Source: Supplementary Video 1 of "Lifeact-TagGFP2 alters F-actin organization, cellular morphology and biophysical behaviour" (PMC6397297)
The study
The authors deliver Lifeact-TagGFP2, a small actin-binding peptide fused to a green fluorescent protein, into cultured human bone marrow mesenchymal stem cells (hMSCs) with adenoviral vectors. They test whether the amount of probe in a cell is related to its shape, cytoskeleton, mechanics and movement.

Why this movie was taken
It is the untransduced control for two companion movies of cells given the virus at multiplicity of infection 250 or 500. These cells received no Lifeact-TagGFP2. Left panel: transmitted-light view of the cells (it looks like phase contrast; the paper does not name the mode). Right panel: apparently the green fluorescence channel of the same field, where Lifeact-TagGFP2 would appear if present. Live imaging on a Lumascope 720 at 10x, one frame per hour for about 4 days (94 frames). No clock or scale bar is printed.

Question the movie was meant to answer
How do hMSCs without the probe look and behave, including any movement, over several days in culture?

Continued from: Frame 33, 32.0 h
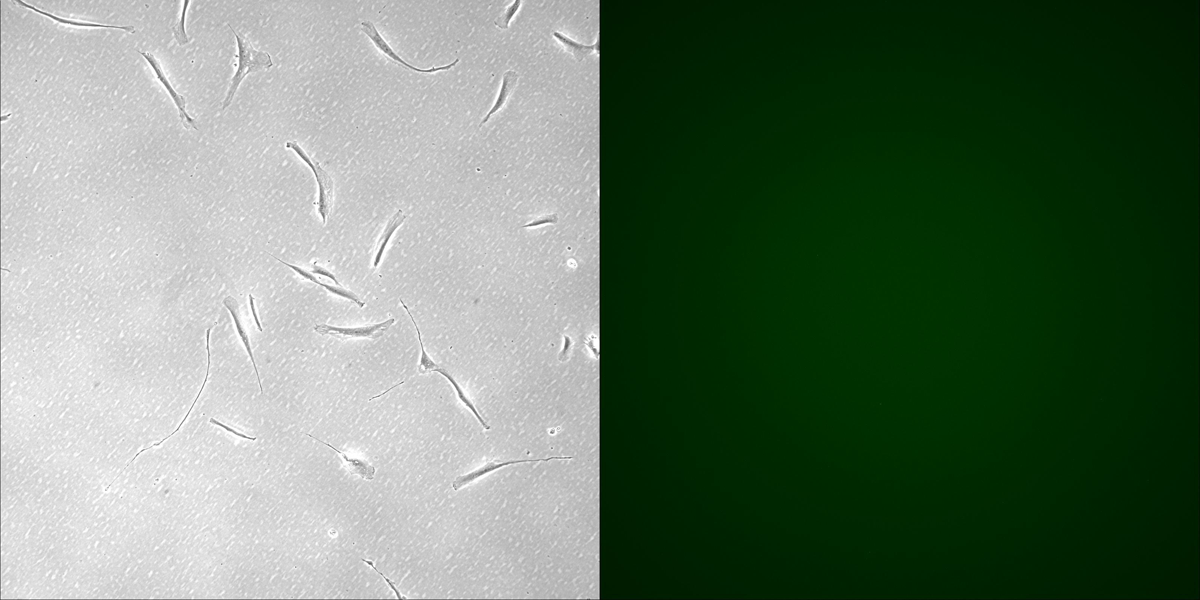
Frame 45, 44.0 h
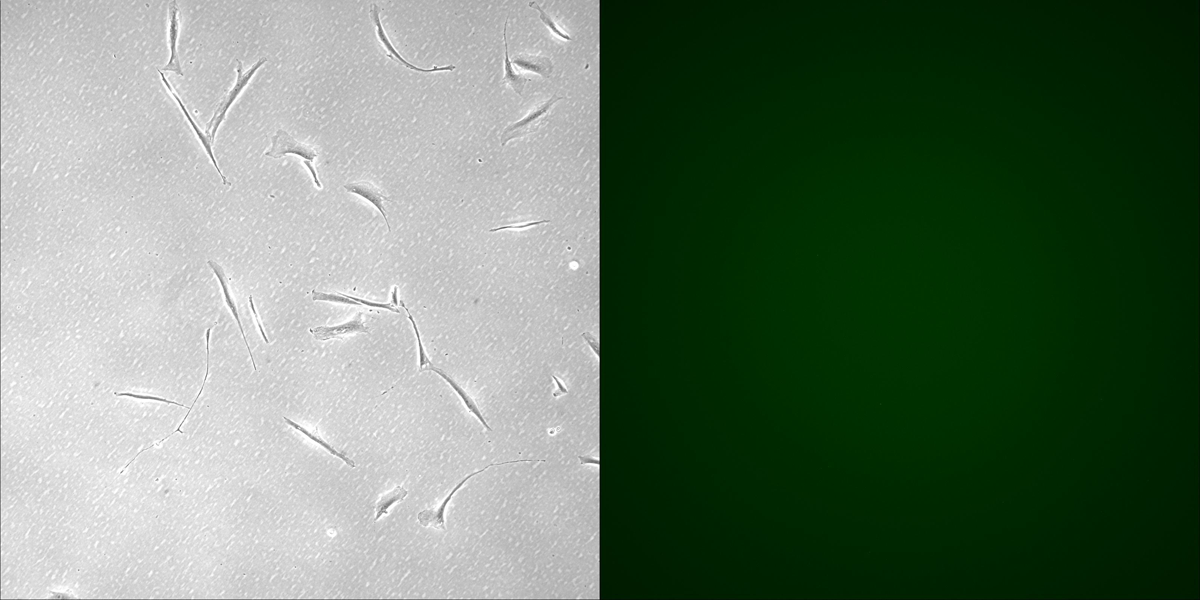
The hMSCs can reverse polarity, not just contract and respread. The tailed cell at lower centre begins with a ruffled front and a thin tail. By 36 h it has evened out into a spindle, and by 38 h the ruffled end lies where the tail was; it then heads back that way. Protrusive actin activity has probably switched ends. By contrast, the lower-right cell keeps its axis, its lamella advancing while a thin tail lags.

The upper-central cell shows front-led stretch and release: it thins to a thread ending in a bright rear knob at 40 h, then draws it in by 42 h.

At the centre, two neighbours successively contact the anchored tailed cell, and the first pulls back by 44 h. The V-shaped upper-left contact forms by 38 h and still holds at 44 h, so contacts are not always brief.

The torn segment right of centre is reduced to dots by 33 h, supporting an abandoned tail, while the lower-left strand persists but shortens. The other segment, at lower centre, is followed by a cell crawling in from below at 33–34 h and is gone by 35 h as that cell draws back. It probably served as a guide; in other work, membrane tracks left by fibroblasts steer cells that follow (PMC10431708). No division is evident; green remains background.

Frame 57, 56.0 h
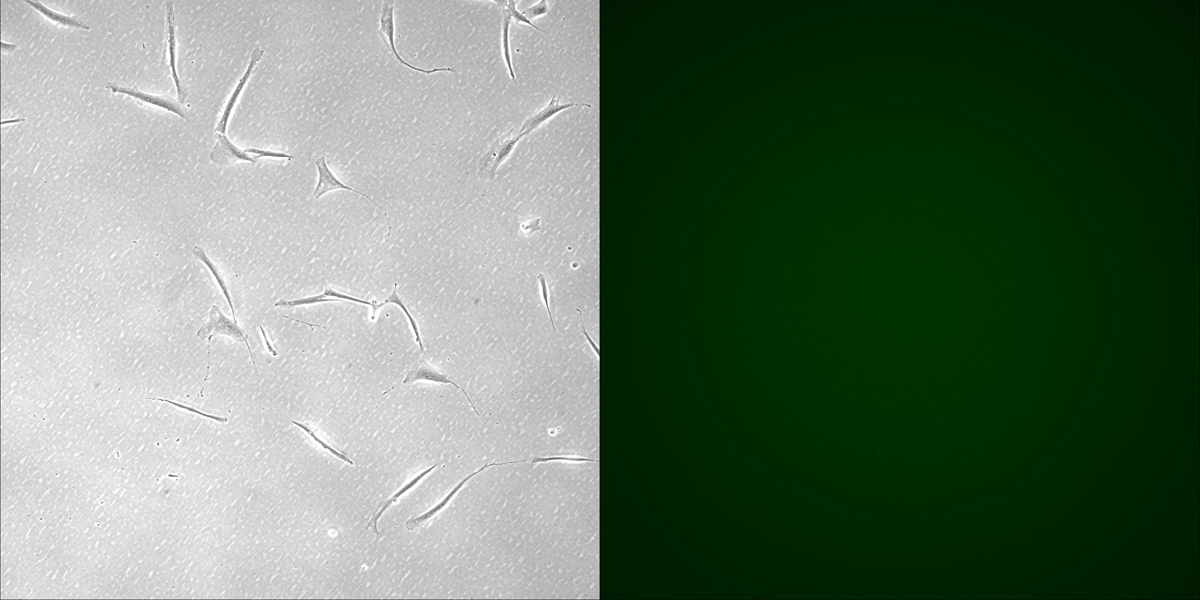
The hMSCs now show directly how a cell can abandon its tail. The ruffled cell beside the central horizontal spindle leads leftward with a broad front and lagging tail, passes over a thin short cell by 52 h, and by 53 h has left a thin thread where its tail lay, then spreads below the vertical spindle. Contractile pull probably outmatched the tail's strength before its adhesions released. The lower-left strand breaks into a row of dots by 48 h, favouring a discarded tail over a living cell.

At the central junction with the anchored cell, a small body comes free at 45 h, wanders as a compact cell, returns by 50 h and respreads in the same place. It may be a small neighbour that had lain along the others, so its appearance does not show division.

Polarity also changes without much travel. The lower cell of the central chain broadens at its contact end by 54 h and parts from its neighbour, keeping a tail behind. The lower-right cell instead loses its lamella by 50 h, narrowing to a spindle with its advance stalled. The right-hand spindle collapses by 46 h, partly elongates, then compacts again, so recovery is not always lasting. No division is established; green stays background.

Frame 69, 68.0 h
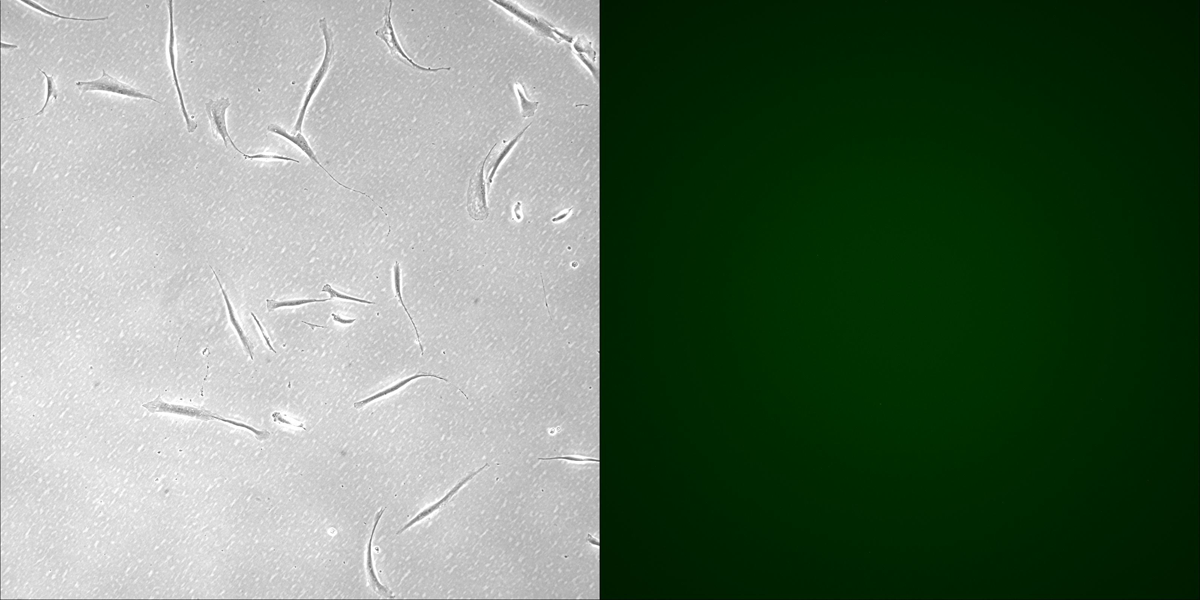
The hMSCs go through repeated contraction and respreading. The long cell near the top collapses into a phase-bright body with a ruffled margin by 58 h, stretches out again toward the field edge at 59 h and is partly out of view at 60 h. A rounded body then moves back from that edge at 61–62 h, respreads with ruffled ends by 64 h and is a long spindle by 66 h. If it is the same cell, it returns as one, arguing against completed mitosis, but the edge crossing leaves its identity open. Adhesion loss under myosin II tension, then actin-driven spreading, is the likely sequence. The lower-centre spindle and one at upper right contract late, outcome open.

Below this cell, the triangular one narrows and edges away from its tail, whose tip stays anchored for all 12 hours. The right-hand tailed spindle instead snaps its tail at about 63 h: a gap opens, the body rounds up and moves off, and the thread stays where it was, probably because its adhesions outlasted its strength.

The central horizontal spindle, which I treated as one cell, separates into two by 61 h and they rejoin by 63 h, while a small cell leaves their junction. Two cells end to end seems likelier than division, as no rounding is seen. The ruffled cell crawls to the lower-left spindle, joining it end to end. Green stays background.

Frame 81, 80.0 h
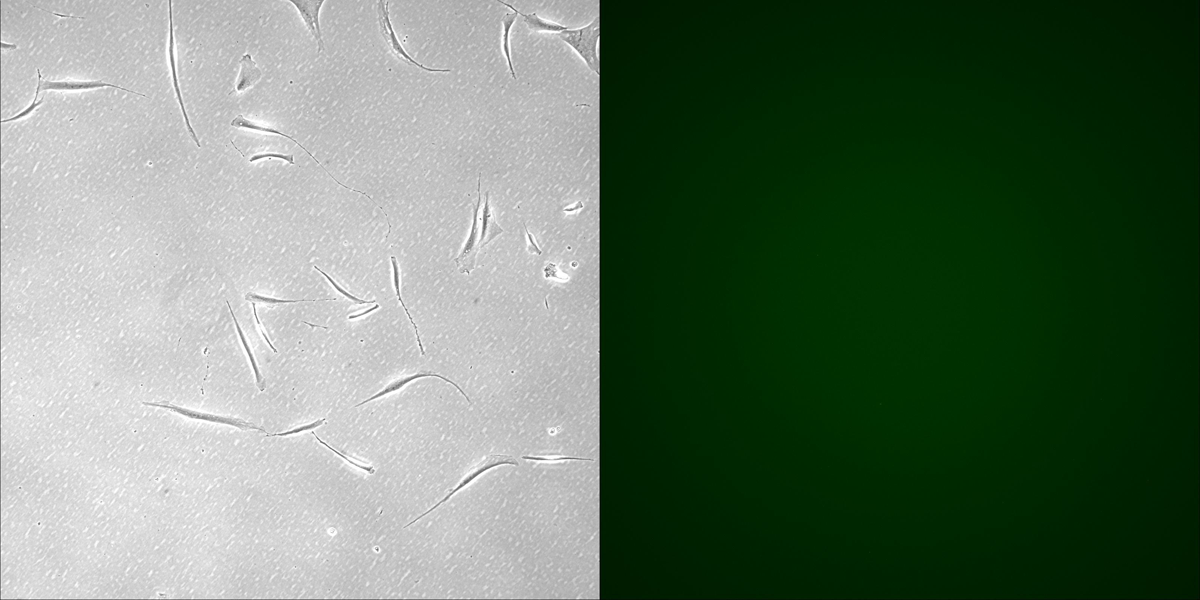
The hMSCs that ended the last interval contracted mostly recover, so retraction looked reversible rather than terminal. The upper-right cell is a spindle again by 72 h and moves up to the corner cluster. The lower-centre cell shows a saltatory step: it sends out one thin process that lengthens until 74 h, then at 76–77 h its body contracts and moves along that process to its tip, becoming compact and phase-bright before re-elongating by 80 h. The tip probably gripped firmly enough for myosin II tension to haul the body forward once the old attachment gave way. Overlap with its neighbours keeps division there uncertain.

The long cell near the top releases its lower neighbour by 72 h and leads upward, partly out of view, with its narrow rear lagging. That neighbour's tail, now beaded, stays anchored as its body shifts away, showing how persistent rear attachment can be.

The central pair separates by 70 h, and the small cell below it touches the anchored tailed cell at 74 h, then withdraws by 76 h. At far left, an end-to-side contact forms by 72 h and still holds at 80 h, even as one partner's body slides away and leaves only its thinned end at the junction. Green remains background.

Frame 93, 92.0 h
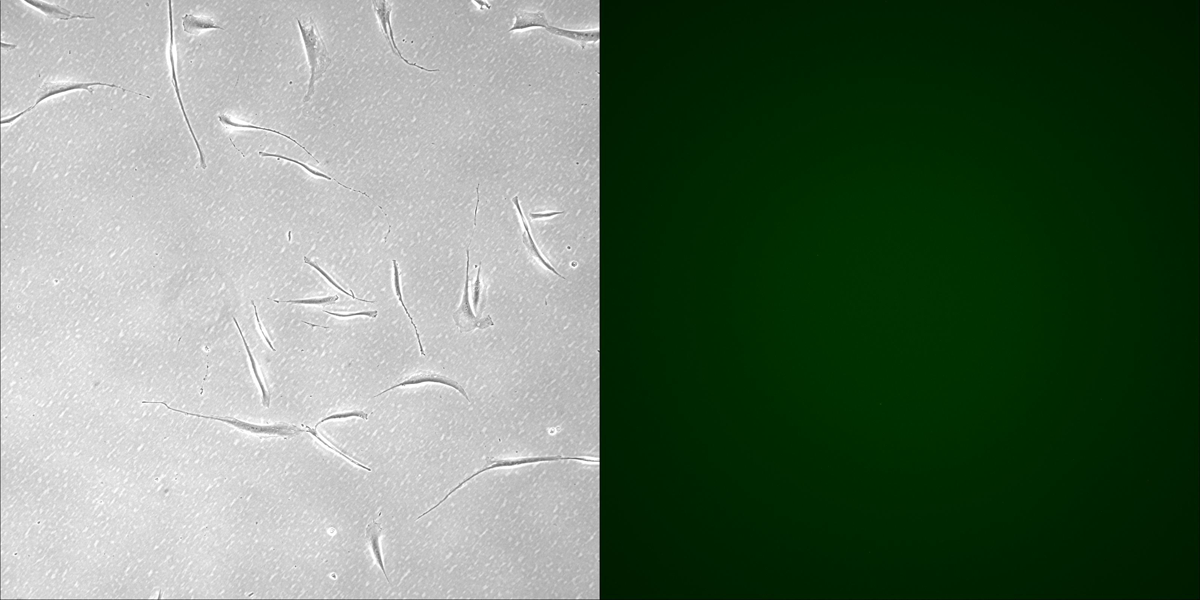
The hMSCs remain motile after nearly four days but are now at their slowest, their bodies shifting little more than a third as far per hour as on the first day. The cell with a broad lamella right of centre shows why tails get abandoned. It leads downward with a narrow neighbour alongside while its tail tip holds, thinning the tail by 90 h; by 92 h a thread lies behind it, separated by a gap. Traction probably broke the tail before its adhesions released.

At the centre, a cell leads with its wide end to the anchored tailed cell by 86 h, then narrows there. By 92 h its opposite end is thicker and the contact end is a thin tail. This suggests contact-triggered repolarisation, though one case is weak evidence. The anchored cell itself barely changes.

The blebby body at right respreads by 82 h and joins a spindle end to end, confirming reversible retraction. The small cell above rounds and re-elongates repeatedly, without evident division. A new cell crawls in from below. Green remains background, so all this behaviour occurs without detectable probe.

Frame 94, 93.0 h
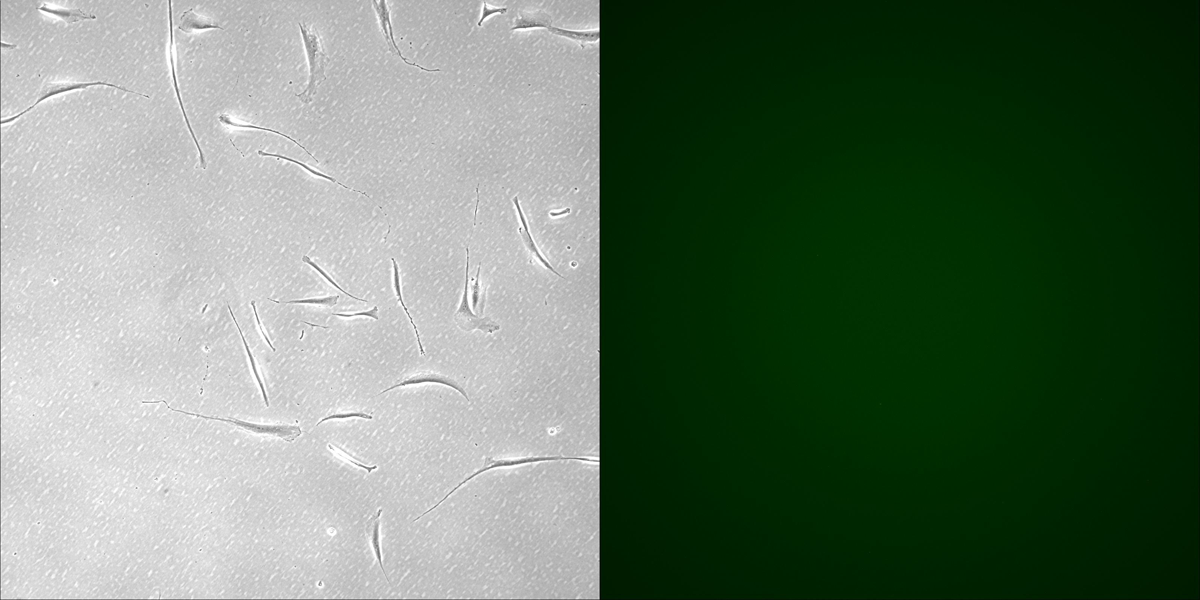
The hMSCs end the movie still breaking contacts and repolarising. The three-cell contact at lower centre disperses within this last hour. The thin lower cell withdraws its contact end furthest, becoming shorter and phase-bright, while its opposite end advances slightly and forks. The upper spindle draws apart only a little, and the long-tailed cell's narrow contact end is now a ruffled fan. Contractility probably pulled the thin cell free, and its protrusion away from the contact would fit contact inhibition of locomotion, but the fan spreading toward the gap shows not every partner recoiled.

Right of centre, the broad cell extends its lamella further while the thread behind it stays put, strengthening the torn-tail reading. The small cell above pulls in one end and compacts again; the anchored tailed cell barely changes.

No division was established at any point, although hourly sampling could miss a brief mitosis. Green remains background, so crawling, contraction and tail loss all occur without detectable Lifeact-TagGFP2.

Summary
Human bone marrow mesenchymal stem cells behave here as solitary, fibroblast-like crawlers. In such cells generally, Arp2/3-driven actin assembly pushes a front, integrin adhesions grip, and myosin II pulls in the rear; the movie shows only the resulting shape changes. Early on, many cells are compact and phase-bright, and some round up or spread within an hour (0–6 h). By 24 h most are spindles or broad-fronted cells with long tails. They keep crawling, meeting, parting and reversing polarity throughout, but slow down: bodies shift about half as far per hour after 26 h as in the first day, and little more than a third as far by 80–93 h. Contraction is often reversible, with single cells collapsing and re-elongating many times. Rears usually lag and sometimes fail: threads remain behind departing cells at 25, 53, 63 and 92 h, and isolated strands break into dots. Many positions change abruptly between 24 and 25 h, and both companion movies break at the same frame, so a shared gap or disturbance is likely and identities across it are uncertain. Movement continues to 93 h, with no division established and no cell-shaped green signal.

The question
Without the probe, the hMSCs stay mostly elongated and motile for four days, moving by broad-front extension and delayed tail release, with pauses, rounding, reversals and mostly temporary contacts, though some last eight hours or more. The movie answers this clearly for shape and for the presence of movement: compare 0, 6, 24, 56 and 93 h, with migration clearest at 4–6 h, 25–32 h and 80–93 h. It answers only partly for speed, persistence and division, because there is no scale bar, sampling is hourly, cells cross the field edges and 24–25 h is discontinuous. The slowing is measured, but it occurs in the companion movies too, with a step at the break, so it may partly reflect changed conditions or timing. The blank green channel fits absent probe but cannot exclude very weak signal; the same channel brightens strongly over time in both companion movies. This control cannot by itself show what Lifeact-TagGFP2 does; that needs the companions.

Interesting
Cells tear off tails instead of releasing them. Threads at 25, 53, 63 and 92 h could mean that rear adhesions turn over more slowly than fronts advance. In other work, mesenchymal stem cells leave β5-integrin-positive membrane tracks, and such tracks from fibroblasts guide following cells (PMC10431708); at 33–34 h one cell here follows a torn tail. I am fairly confident of tail loss, less of its cause. Imaging β5 integrin, paxillin and membrane every few minutes, with calpain or myosin II inhibited, would test it.

Cells become longer and thinner: the median outline's length-to-width ratio rises from about 1.8 at 0 h to 2.4 at 24 h and about 3 to 4 after 60 h, though touching cells counted together inflate it. They may be finishing attachment and polarising, or adapting to sparse culture, and longer, better anchored cells might also be slower. Repeating with different times after plating, densities and no medium change would separate these.

Cell-sized outlines in view stay at about 20–26 and no mitosis was established. These cells may be cycling slowly, perhaps from low density, donor age or light stress. Confidence is low, because migration across the edges and brief mitoses could mislead. EdU or Ki-67 labelling, an unilluminated control and faster imaging of a larger field would test it.

